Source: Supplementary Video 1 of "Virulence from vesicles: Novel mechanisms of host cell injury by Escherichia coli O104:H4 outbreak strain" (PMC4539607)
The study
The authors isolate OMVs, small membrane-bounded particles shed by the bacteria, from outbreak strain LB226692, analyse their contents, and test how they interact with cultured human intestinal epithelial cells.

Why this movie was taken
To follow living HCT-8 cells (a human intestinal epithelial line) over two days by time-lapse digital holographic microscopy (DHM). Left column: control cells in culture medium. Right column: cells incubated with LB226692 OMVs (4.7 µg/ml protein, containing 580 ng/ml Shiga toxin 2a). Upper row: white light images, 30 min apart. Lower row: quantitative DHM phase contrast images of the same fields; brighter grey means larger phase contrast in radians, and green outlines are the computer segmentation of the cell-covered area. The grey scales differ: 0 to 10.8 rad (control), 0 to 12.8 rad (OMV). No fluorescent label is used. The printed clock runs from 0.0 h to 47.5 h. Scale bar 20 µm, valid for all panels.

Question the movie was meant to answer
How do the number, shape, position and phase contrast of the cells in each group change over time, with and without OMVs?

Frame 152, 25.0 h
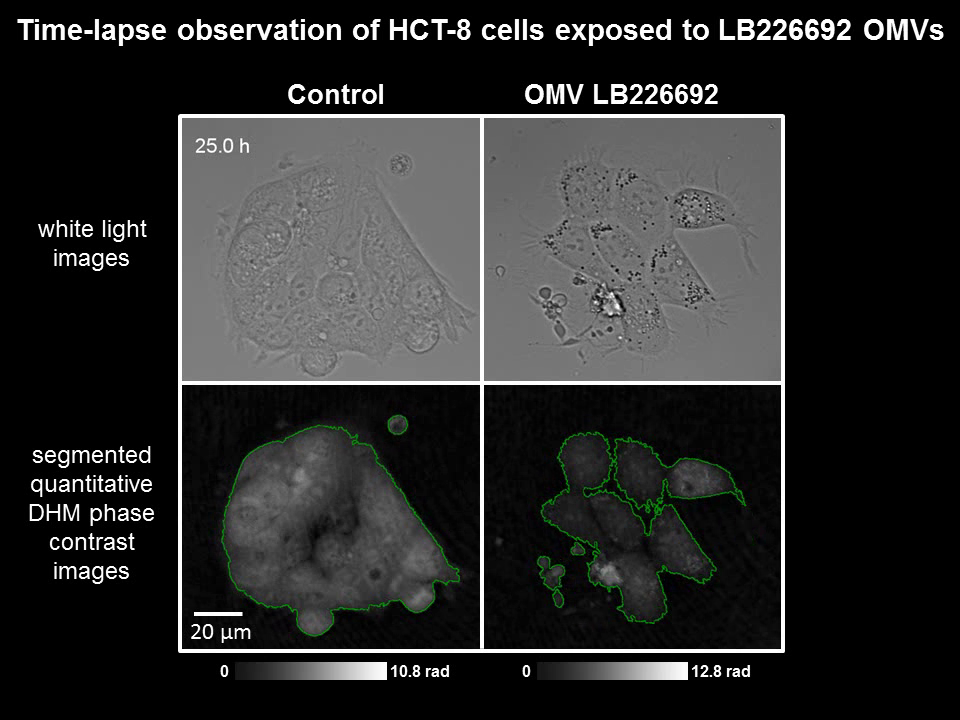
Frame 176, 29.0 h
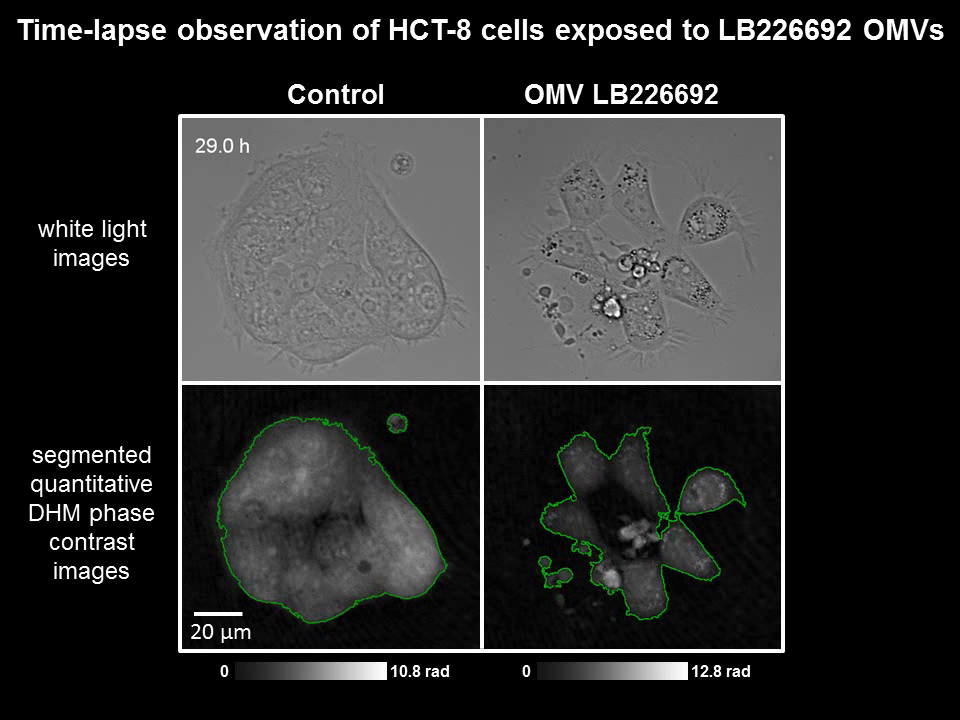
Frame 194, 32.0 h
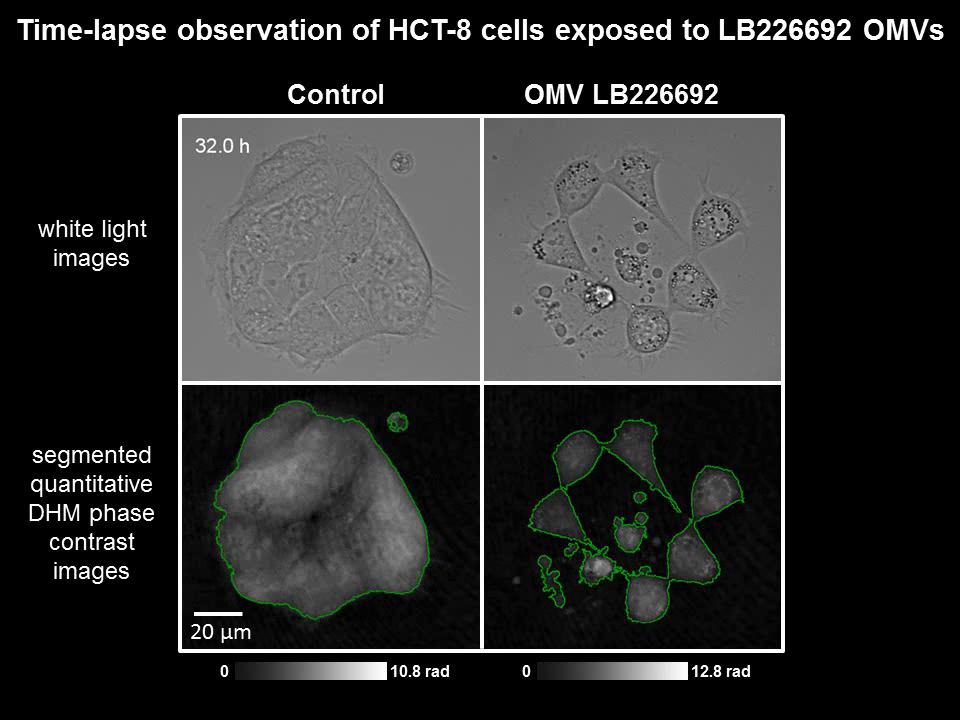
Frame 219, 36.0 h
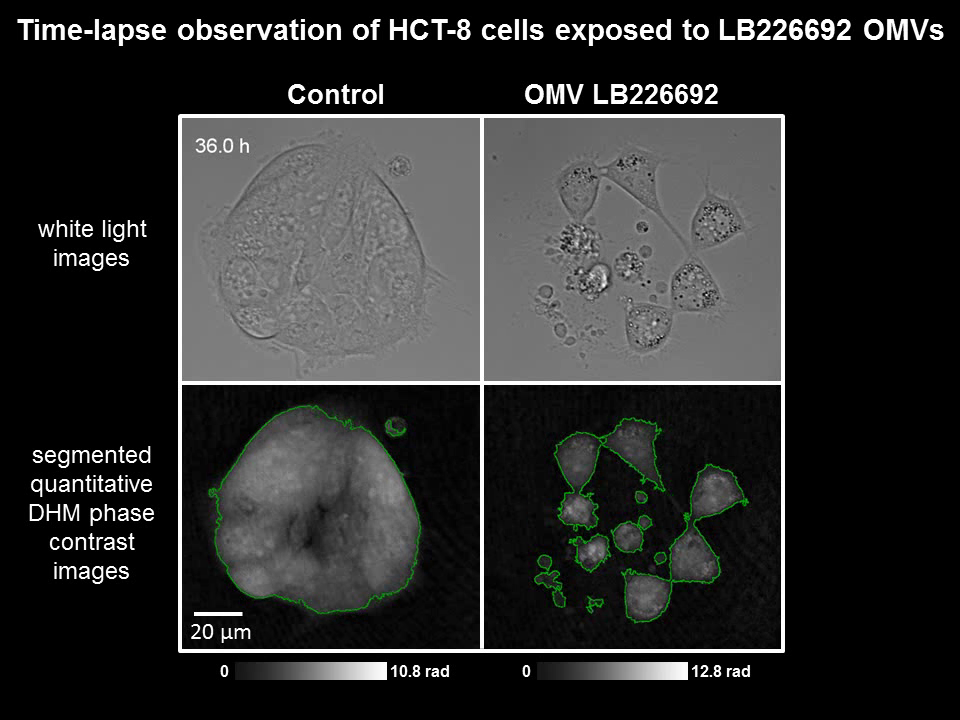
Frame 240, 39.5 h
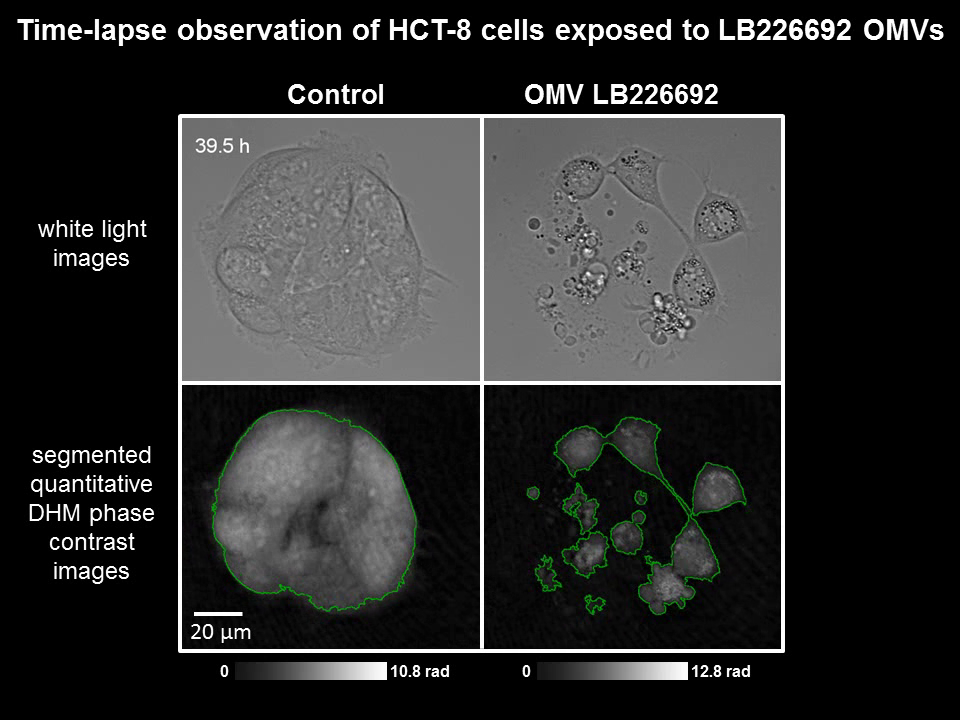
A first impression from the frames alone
Death seems to travel to cells bordering an earlier corpse, and the survivors are those farthest from the first death. Seen: the five deaths (first seen at 22.0, 28.5, 36.0, 38.5 and 45.0 h) start at one edge cell. They continue in the central cell, then the flank cell beside both corpses, then the cell beside the first corpse, then the cell beside the fourth corpse. The three survivors lie on the far side of the island. Inference: corpses or their debris could re-release Stx2a or OMV cargo, pass on a death signal, or remove junctional and adhesive support from neighbours. Against this, eight cells packed together mean most cells border a corpse, all ring cells bordered the central corpse, and the order could be chance or a local adhesion difference.

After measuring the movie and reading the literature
Deaths were one-sided; spreading is not shown
In the only vesicle-treated patch filmed, five of eight cells died, the four later deaths were the four cells nearest the first, and the three farthest cells lived, but one small patch cannot show whether death passed from cell to cell.

The tests that a claim of spreading needs cannot be run: there is one treated island, no induced corpse and no labelled toxin. The tests that can be run do not show it.

Seen: in the island under OMVs carrying Shiga toxin 2a, five of eight cells die. The vacuolated lower-left cell bursts into blebs at 22.0 h, then the central cell at 28.5 h, the left at 36.0 h, the bottom at 38.5 h and the right at 45.0 h. Three upper cells are whole at 47.0 h. The last frames, labelled 47.5 h, repeat an image from 23.5 h and change nothing.

The deaths are one-sided. The four later deaths are the four cells nearest the first; the survivors are the three farthest. With the first death fixed this is a 1 in 35 event, and 0.03 to 0.04 after correcting for four distance measures. The pattern was noticed before it was tested, in one island.

Passing from corpse to neighbour is not supported. Three of four later deaths border an earlier corpse on clear contacts, four of four on generous ones; shuffled orders do as well 68% and 19% of the time. Given which cells died, their order is chance (P 0.21 to 0.54). The bottom cell lay against or tied to the first corpse for about 13 h and died fourth. Two survivors bordered the central death site for 19 h. These negatives weigh lightly: in simulations with a tenfold risk beside corpses, my tests found spread at most a quarter of the time, and the border test never.

The simplest account is separate, delayed apoptosis after shared exposure. The paper's population assays show that OMVs with Stx2a cause apoptosis with raised caspase-9 and -3, and Stx2a-negative OMVs do not. Chance, or kinship between adjacent cells, could give a one-sided pattern; sister cells die at correlated times under a drug. Kinship is not visible here, and early phase contrast did not predict death, so this is inference. Re-release of toxin or TNF-type killing is possible; protection of neighbours is also known. In the control, one cell shrinks and probably detaches early without a run of deaths, a single event without toxin.

The paper reports the five deaths, at somewhat later times than the clock, and the break-up of the patch. I found no spatial reading in its DHM text, Fig. 7, Fig. 6 or the searched supplement. The deaths are real, the one-sidedness is suggestive, and spread is undecided.

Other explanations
1. Death signal, or Stx2a/OMV cargo re-released from corpses: about 12%. For: the distance gradient; Stx2-exposed cells release active toxin, partly on vesicles; deaths per cell-hour bordering a corpse 0.034 against 0.020 not bordering (3 and 1 deaths, strict), or 0.043 against 0 (4 and 0, loose). Against: toxin is already in the medium; A and B survive 19 h beside a death site; delays are long. Needed tests (many islands, induced corpses, labelled toxin) cannot be run here.
2. Loss of support when a neighbour dies: about 8%. For: the patch opens into a ring and its cells narrow. Against: A and B lost a neighbour, rounded or stretched, and lived; C rounded at about 17-23.5 h, re-spread and lived. Needed test (traction or cut contacts) cannot be run.
3. Outside gradient in OMV settling, medium or light: about 5%. It would give the same bias without transfer; not testable in one field.
4. Something else: about 3%.
5. Artefact: excluded for the deaths; only the last five frames are misplaced.
Control island: one upper cell shrinks to a dark body by 6 h and a round body floats beside the patch by 12 h, probably a death or detachment. No burst of deaths follows beside it and the patch is whole at 47 h. This is one event, without toxin, so it says only that one lost cell need not spread.

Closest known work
Nearest: PMC3779319 (opened), apoptosis-induced apoptosis through Eiger/TNF in fly discs and mouse hair follicle. Same idea; it has genetic proof and no toxin. Left as new would be only the case of Stx2a/OMV-treated cells, and that is not shown here.
PMC4539607 (source, opened): same deaths and times; no spatial reading found.
PMC6050230 (opened): Stx2a is released again by cells that took it up, partly on exosomes. A route, not a neighbour order.
PMC13367898 (opened): Stx2 vesicles from HeLa cells reduce Vero viability, comparable to free toxin. Same caveat.
PMC11639682 (opened): ferroptosis spreads in waves at about 5.5 µm/min; apoptosis was less ordered in space. Here 20-42 µm takes 6.5-23 h, so not such a wave.
PMC8590049 (opened): cells under apoptotic stress protect neighbours through FGF2; opposite sign.
PMC6303304 (opened): sister leukaemia cells have correlated times to death under drug; supports the kinship rival.
PMC12528690 (opened): dying cells leave a footprint on the substrate, similar to debris here.
PMC5310930 (opened, keyword search): O157 OMVs; no passage on neighbour or bystander death found.
PMC7404996, PMC10588663: listings only.

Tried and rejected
Spread by contact: not above chance, but the test has no power. Ordered front among the dead: chance. Early phase contrast as predictor of death: none. Texture trace as automatic death detector: confounded by moving debris. Spliced end frames as the cause: rejected. Unconditional P = 0.004 for survivor distance: set aside because it counts G's corner position as evidence. My earlier statement that the control shows no comparable cell loss was too strong: one control cell shrinks and probably detaches early.

